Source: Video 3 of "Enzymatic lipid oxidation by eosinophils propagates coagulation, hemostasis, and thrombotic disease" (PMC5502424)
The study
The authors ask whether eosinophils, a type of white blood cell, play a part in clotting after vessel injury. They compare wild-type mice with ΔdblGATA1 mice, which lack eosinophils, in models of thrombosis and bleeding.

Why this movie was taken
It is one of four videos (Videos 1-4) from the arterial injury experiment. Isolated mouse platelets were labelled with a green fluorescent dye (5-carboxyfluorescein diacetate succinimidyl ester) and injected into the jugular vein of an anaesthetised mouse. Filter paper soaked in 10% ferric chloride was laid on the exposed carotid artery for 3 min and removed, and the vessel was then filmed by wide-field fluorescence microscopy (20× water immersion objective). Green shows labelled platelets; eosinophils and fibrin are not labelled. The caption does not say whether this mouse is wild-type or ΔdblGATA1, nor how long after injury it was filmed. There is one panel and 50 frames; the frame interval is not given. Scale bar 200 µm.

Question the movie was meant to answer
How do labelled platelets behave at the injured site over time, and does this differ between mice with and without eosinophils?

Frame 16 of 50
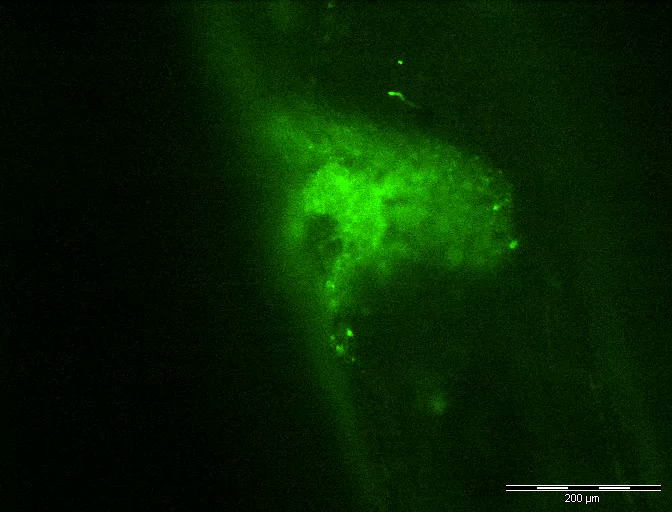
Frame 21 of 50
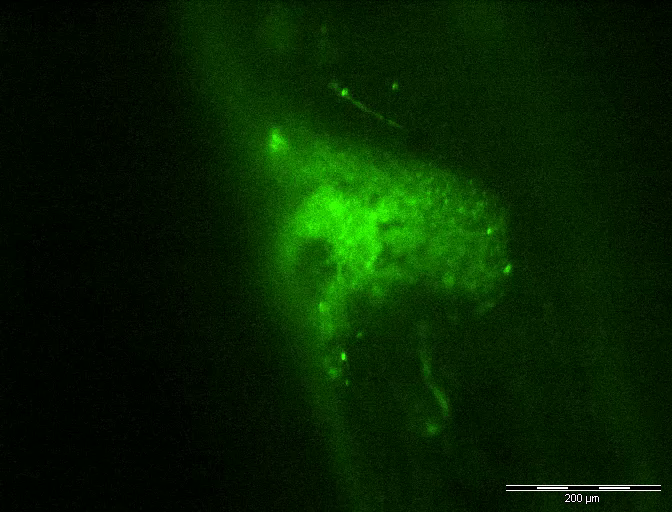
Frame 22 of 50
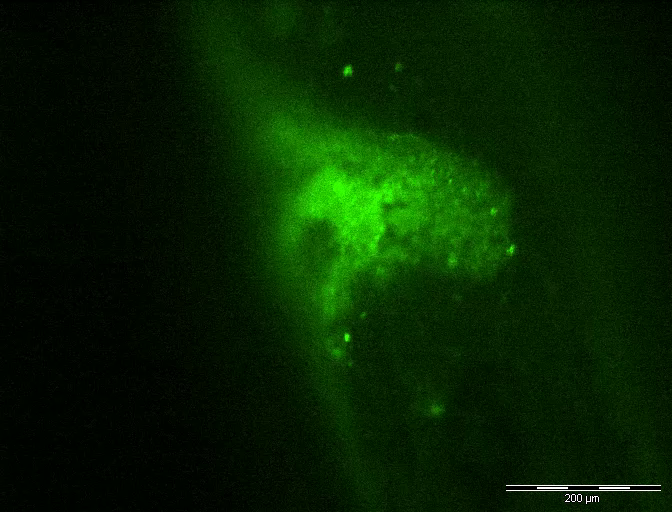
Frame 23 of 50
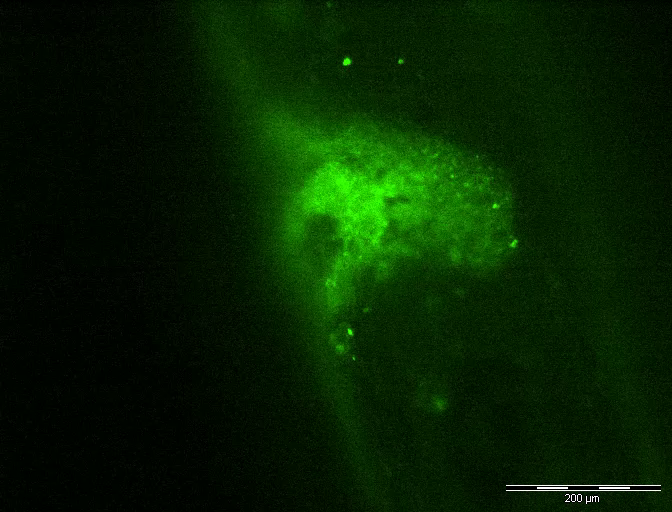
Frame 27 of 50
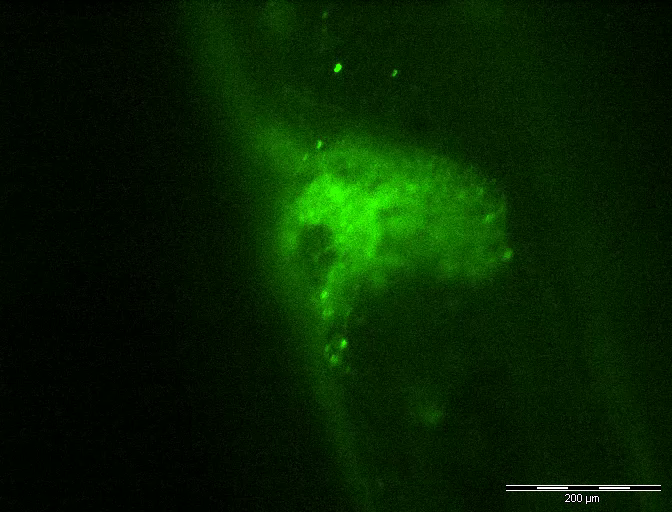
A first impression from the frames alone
A bright body arrives, creeps in one direction beside a fixed neighbour, vanishes, and may reappear farther along the same line. Seen: the body appears at frame 17 after the curved track of frame 16, then drifts about 40 µm away from the thrombus through frame 30 while its smaller neighbour follows the vessel. It is gone at frame 31. A bright cluster is seen at frame 34 roughly on the continuation of that drift line, about 100 µm farther from the thrombus relative to the same neighbour (my estimate from the contact sheets). Inference: the cluster may be the same body after release, so slow creep would have given way to much faster transport. The earlier notes treated loss and cluster as separate. Steady creep for over ten frames beside a fixed point suits rolling or slipping on failing bonds, or a nearly stagnant layer. Its drift away from the clot could also be the return limb of an eddy that carries shoulder clumps to the near wall.

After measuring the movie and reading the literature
A creeping platelet clump of changing brightness
In one movie of an injured mouse artery, one tiny labelled platelet clump crept about 37 µm past a fixed platelet while its brightness rose and fell about fourfold, then vanished; whether a clump seen four frames later and 99 µm farther on is the same one cannot be decided.

First, the limits. This is one body in one of four movies, and the tests that would show its mechanism (depth, a wall marker, a VWF label, a single-platelet brightness standard) cannot be run on these files. No link to missing eosinophils can be drawn.

When an artery is injured, platelets build a clot but also land, slip and leave around it. Here one small labelled body seems to do this near the shoulder of a carotid thrombus in an eosinophil-deficient mouse five minutes after injury.

The motion is real. The vessel swings by up to 35 pixels about every 6.6 frames, so I registered every frame on the thrombus. The neighbouring speck then stays put to about a pixel, and a third spot keeps its place to 1.3 µm. Against these the body moves 37 µm from frame 17 to frame 30. It is not steady: it slows from about 3.7 to 1.7 µm per frame, turns by about 21° and nearly stops twice. By frame 31 it is gone.

Its brightness also changes. In units of the fixed speck it is 3.1 at frame 19, 1.2 at 20, 3.8 at 22, 1.8 at 25, 5.0 at 29 and 2.6 at 30. Widening the aperture from 6 to 14 pixels leaves the range at about fourfold, so modest defocus is not the cause. The neighbour varies by 8% and the body by 36%; but 2 of 17 comparable fixed specks vary even more, so this is suggestive only. My reading is a micro-aggregate sliding on weak bonds, probably exchanging platelets. A slow layer or eddy is the main rival.

The reappearance at frame 34 is undecided. The cluster lies 99 µm onward and 5 µm off the late drift line. Its site was in view and empty in 5 of 5 earlier views, two of them at the edge, so it arrived later. Yet it is 2.3 times brighter than the body at frame 30, the jump is unseen, and clumps at frames 41 and 47 had no creeping precursor.

In Videos 1, 2 and 4, none of the tracker's 10 candidates survived inspection.

The paper reports dissolution of the whole thrombus and occlusion times, not this. Reversible rolling VWF-platelet aggregates are known in flow chambers, simulated and reviewed; embolising labelled platelets in mouse carotids are known. What remains is one in-vivo track of a known kind. A wider field, depth sections and VWF labelling would decide it.

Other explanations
1. Slow layer or return limb of an eddy, no bonds (about 30%). For: curved, slowing path where tracks bend (frames 16, 21); other clumps move slowly or linger at the shoulder. Against: a much longer streak crosses the same image position at frame 21, and the body nearly stops for single frames. The streak may be at another depth, so not excluded. Flow direction could not be read.
2. Aggregate on a stretching VWF strand or platelet tether (about 12%). For: displacement slows as if nearing full extension. Against: no strand visible; VWF not labelled.
3. Rolling leukocyte carrying labelled platelets (about 5%). For: slow creep, lobed ring at frame 30. Against: at frame 20 it is nearly as small and dim as the fixed speck. Leukocytes are unlabelled, so untestable.
4. Tissue drift or registration error: rejected; two fixed spots do not share the creep.
5. Focus alone for the brightness: unlikely. In frames 19 and 20 the neighbour is sharp in both, yet the body falls from 3.1 to 1.2 units, and a wider aperture does not recover the light.

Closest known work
Nearest: PMC7488753 (opened): VWF-platelet aggregates form reversibly and roll along a VWF-coated channel at high shear. Same: slow-moving aggregates that form and disperse. Differs: in vitro, VWF identified, much larger aggregates. Left as new: one in-vivo track in an injured carotid with its brightness over time, without proof of mechanism.
PMC6763557 (opened): review of stop-and-go motion on VWF, tethers, transient aggregates, eddies near thrombi. Differs: no such track.
PMC12687593 (opened): simulated repeated formation and dissolution of VWF-platelet aggregates; says in-vivo observation is likely even more challenging than in vitro. Differs: simulation, no injury.
PMC5576334 (opened): labelled platelets in injured mouse carotid; thrombi of at least 100 µm wash away in β3-mutant mice. Differs in size; no slow creep in the passages read.
PMC2853564 (opened): CFSE platelets in mouse carotid, fluorescent emboli counted. Differs: plaque rupture; no creep in the passages read.

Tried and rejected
Other creeping bodies: 1 of 1 mover in Video 3 is this body; 0 of 10 candidates in the other movies is real on inspection. Frame-34 cluster as a pre-existing object: rejected by frames in which its site was in view and empty. Size as a match between frames 30 and 34: uninformative, since the body varies about fourfold. Brightness change as unique to the body: rejected, 2 of 17 comparable fixed specks vary more. Release at greatest size: not supported, since brightness had halved at frame 30 before loss. A first script failed on a wrong index and was rerun. Acquisition rate from the file header: movie file not in the sandbox. A search for eddies trapping platelets near arterial thrombi listed no closer paper.

